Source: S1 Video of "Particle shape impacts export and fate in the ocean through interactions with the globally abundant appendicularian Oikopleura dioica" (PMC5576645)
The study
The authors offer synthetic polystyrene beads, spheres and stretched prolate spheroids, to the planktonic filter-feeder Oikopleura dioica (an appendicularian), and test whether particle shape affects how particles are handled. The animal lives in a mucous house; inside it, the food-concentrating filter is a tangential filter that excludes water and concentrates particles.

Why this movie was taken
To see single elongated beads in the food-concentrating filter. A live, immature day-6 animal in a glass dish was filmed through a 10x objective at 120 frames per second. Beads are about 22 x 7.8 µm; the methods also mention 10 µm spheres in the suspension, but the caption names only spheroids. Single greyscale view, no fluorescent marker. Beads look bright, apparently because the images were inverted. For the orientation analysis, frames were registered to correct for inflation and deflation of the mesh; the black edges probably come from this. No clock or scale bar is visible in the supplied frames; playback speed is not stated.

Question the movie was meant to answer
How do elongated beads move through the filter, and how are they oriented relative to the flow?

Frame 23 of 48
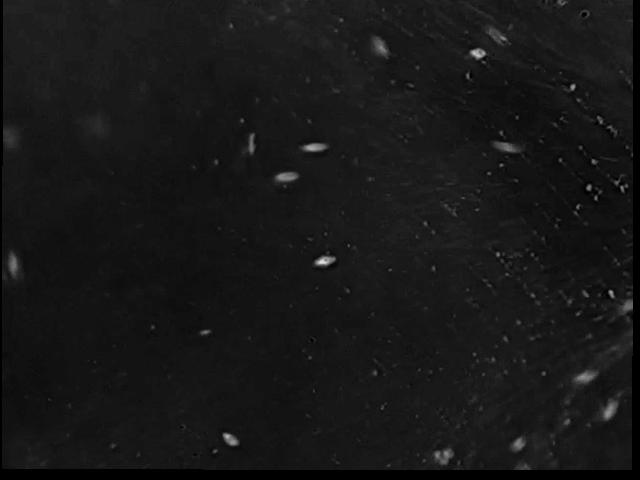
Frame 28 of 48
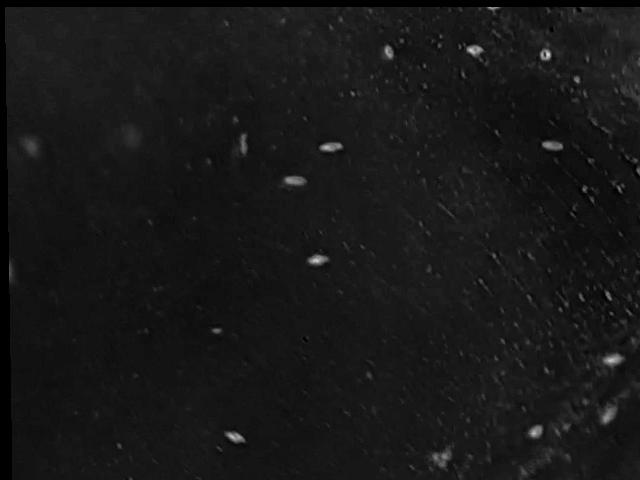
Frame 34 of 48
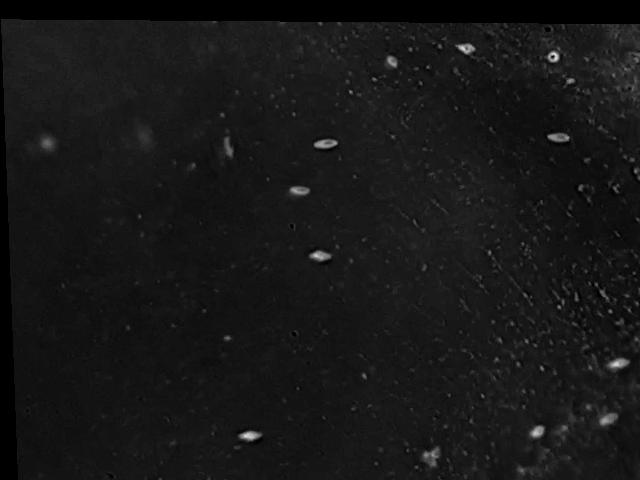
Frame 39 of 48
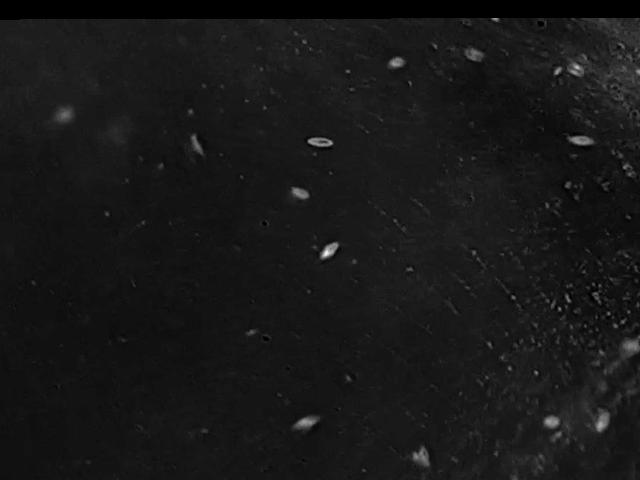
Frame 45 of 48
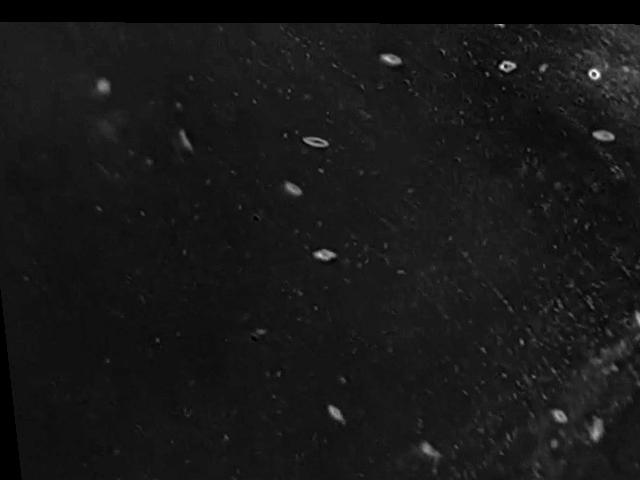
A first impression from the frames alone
Beads that ran freely in the first surge ride with the mesh in the second, suggesting capture during the lull. Seen: the uppermost level bead and the middle bead advance quickly around frames 19-25, stop, then take almost no part in the surge at 38-39; the uppermost drifts back from about 31 and the middle one from about 39. One of the two blurred beads advances until about frame 30, halts, then moves backward almost in step with the upright held bead to frame 48, while its blurred neighbour advances and passes it. Note 7 treated both blurred beads as creeping forward together. Established: particles are known to detach, move and reattach in this filter. Inference: the slack phase is when free beads are re-caught, so each pulse may move a different subset of the load.

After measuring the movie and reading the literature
Still-looking bead actually slides over the moving mesh
In a sea animal's feeding filter, a bead that looks parked during the second surge was sliding forward over mesh particles that were themselves moving backward in the stabilised film, and this stop-and-go transport is already described for the species.

Two tests that would settle this cannot be run: there is no depth information and no unregistered footage. Adhesion is therefore inferred throughout, and the top bead stays unsettled.

The house of Oikopleura holds an elastic mucous filter that stretches and slackens as the tail beats and pauses. Particles stick to it, come loose and stick again on the way to the mouth. The reader proposed that beads that ran in the first surge were caught in the pause and rode the mesh through the second.

On screen the description holds. The top and middle beads run forward to frame 26, stop, and move only 1-2 px between frames 36 and 41 while a bead below moves 63. One blurred bead halts and retreats as the other passes it.

But the film was registered, and the screen is not the mesh. I used fine specks as mesh markers and counted how many each bead passed. In the second surge the middle bead passed 6 of 6 nearby specks by a median 33 px, the low bead 7 of 8, the upright held bead 0 of 5; specks treated as beads gave 3 of 14. The middle bead, standing still on screen, was sliding forward over specks moving backward, and tumbled nearly end-on meanwhile. The top bead is ambiguous: 5 of 7 in one window, 6 of 14 in another, with specks of two speeds around it. Roughly undoing the registration turns the top bead's early backward drift into forward travel; the late retreat after frame 43 survives.

In the lull both level beads match the specks (14 of 14; 23 of 30). That agrees with re-capture but hardly proves it, since the mesh barely moves then. After the surge the middle bead matches 5 of 9 specks, the other four running past it; the top bead matches only 2 of 14. The right-hand blurred bead does end up riding the mesh (12 of 16), as the reader said, but it slid 21 px during the lull and matched only from about frame 35. The low bead was held in mid-surge (8 of 9). So halts are not confined to the slack phase in these four beads. Whether each pulse moves a different subset cannot be judged from two surges.

The source paper sorts beads into suspended and stuck, reports tumbling, and plots this group in Fig 6B without following switches in the passages read; Figs 2, 3 and 5 and S1 Table do not bear on it. Serial detachment and reattachment paced by tail arrest is described in PMC10688231, which cites a 2018 study I could not read. What is left is a caution: in registered footage, 'not moving' need not mean 'stuck'.

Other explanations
1. Reader's version (caught in the lull, ride the mesh in surge 2). For: level beads match specks in 27-31; the right-hand blurred bead rides the mesh in 41-48 (12 of 16). Against: middle passes 6 of 6 specks in surge 2; the blurred bead slipped 21 px in the lull (0 of 7) and a further 10-12 px in 32-39 against 3 of 4 specks, matching mesh only from about frame 35; the low bead was held mid-surge, 8 of 9. As a whole about 10%.
2. Top bead bound to a second, slower mesh layer. For: specks near it have two speeds and two of seven keep step with it in 32-39. Against: its two nearest specks (17,14 and 32,32 px away) slip 22-23 px. About 35% for the top bead, 10% for the middle.
3. Beads never attached, only in slow water. For: no depth; the lull test cannot separate this. Against: middle keeps step with bound specks in 41-48 while free specks run past it (5 of 9 and 4 of 9). About 20%.
4. Registration alone. It explains the top bead's drift from frame 31, and why sliding looks like standing still; it cannot change bead-to-speck gaps locally. About 10% for the whole pattern.
5. Pivoting about one attached point. For: middle and low beads tumble with little on-screen travel near 36-38. Against: they advance a median 33 and 40 px over specks, more than a bead length. About 10%.

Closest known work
PMC10688231 (Hiebert et al. 2023), opened. Same: in O. dioica particles adhere to the food-concentrating filter, then serially detach and reattach toward the mouth; tail arrest relaxes mesh fibres and re-inflation detaches particles. Differs: no slip of single beads against mesh markers, and no timing of each reattachment, in the passages read. It cites Conley et al. 2018, 'A self-cleaning biological filter' (Limnol Oceanogr 63:927), the direct precedent by title; searches did not return it and I have not read it. PMC5966597 (mucous-mesh review): could not be opened. PMC5576645: the source paper, opened. Left as new: only single-bead slip counts in one film and the registration caution.

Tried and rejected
- Median of all local specks as mesh reference: free and bound specks mixed. Excluding specks above +1.5 px/frame biases toward bound specks, so the gap test of a check uses all specks, with no speed filter.
- My first draft gave the top bead a clean lock in 40-47 on a mean slip of 0.0; a check (2 of 14) does not support it. It was withdrawn, although one speck keeps a constant gap from 44 to 48.
- My first draft rested on one speck per bead; replaced by counts.
- Unregistered coordinates: only the left edge was usable, out of view at 24-26 and 36-42 and extrapolated at 43-48.
- Tracking failed for the top bead (16-19) and the upright bead (17-20) where they overlap; not scored there.
- Layer test by speed histogram: too few specks beside the top bead.

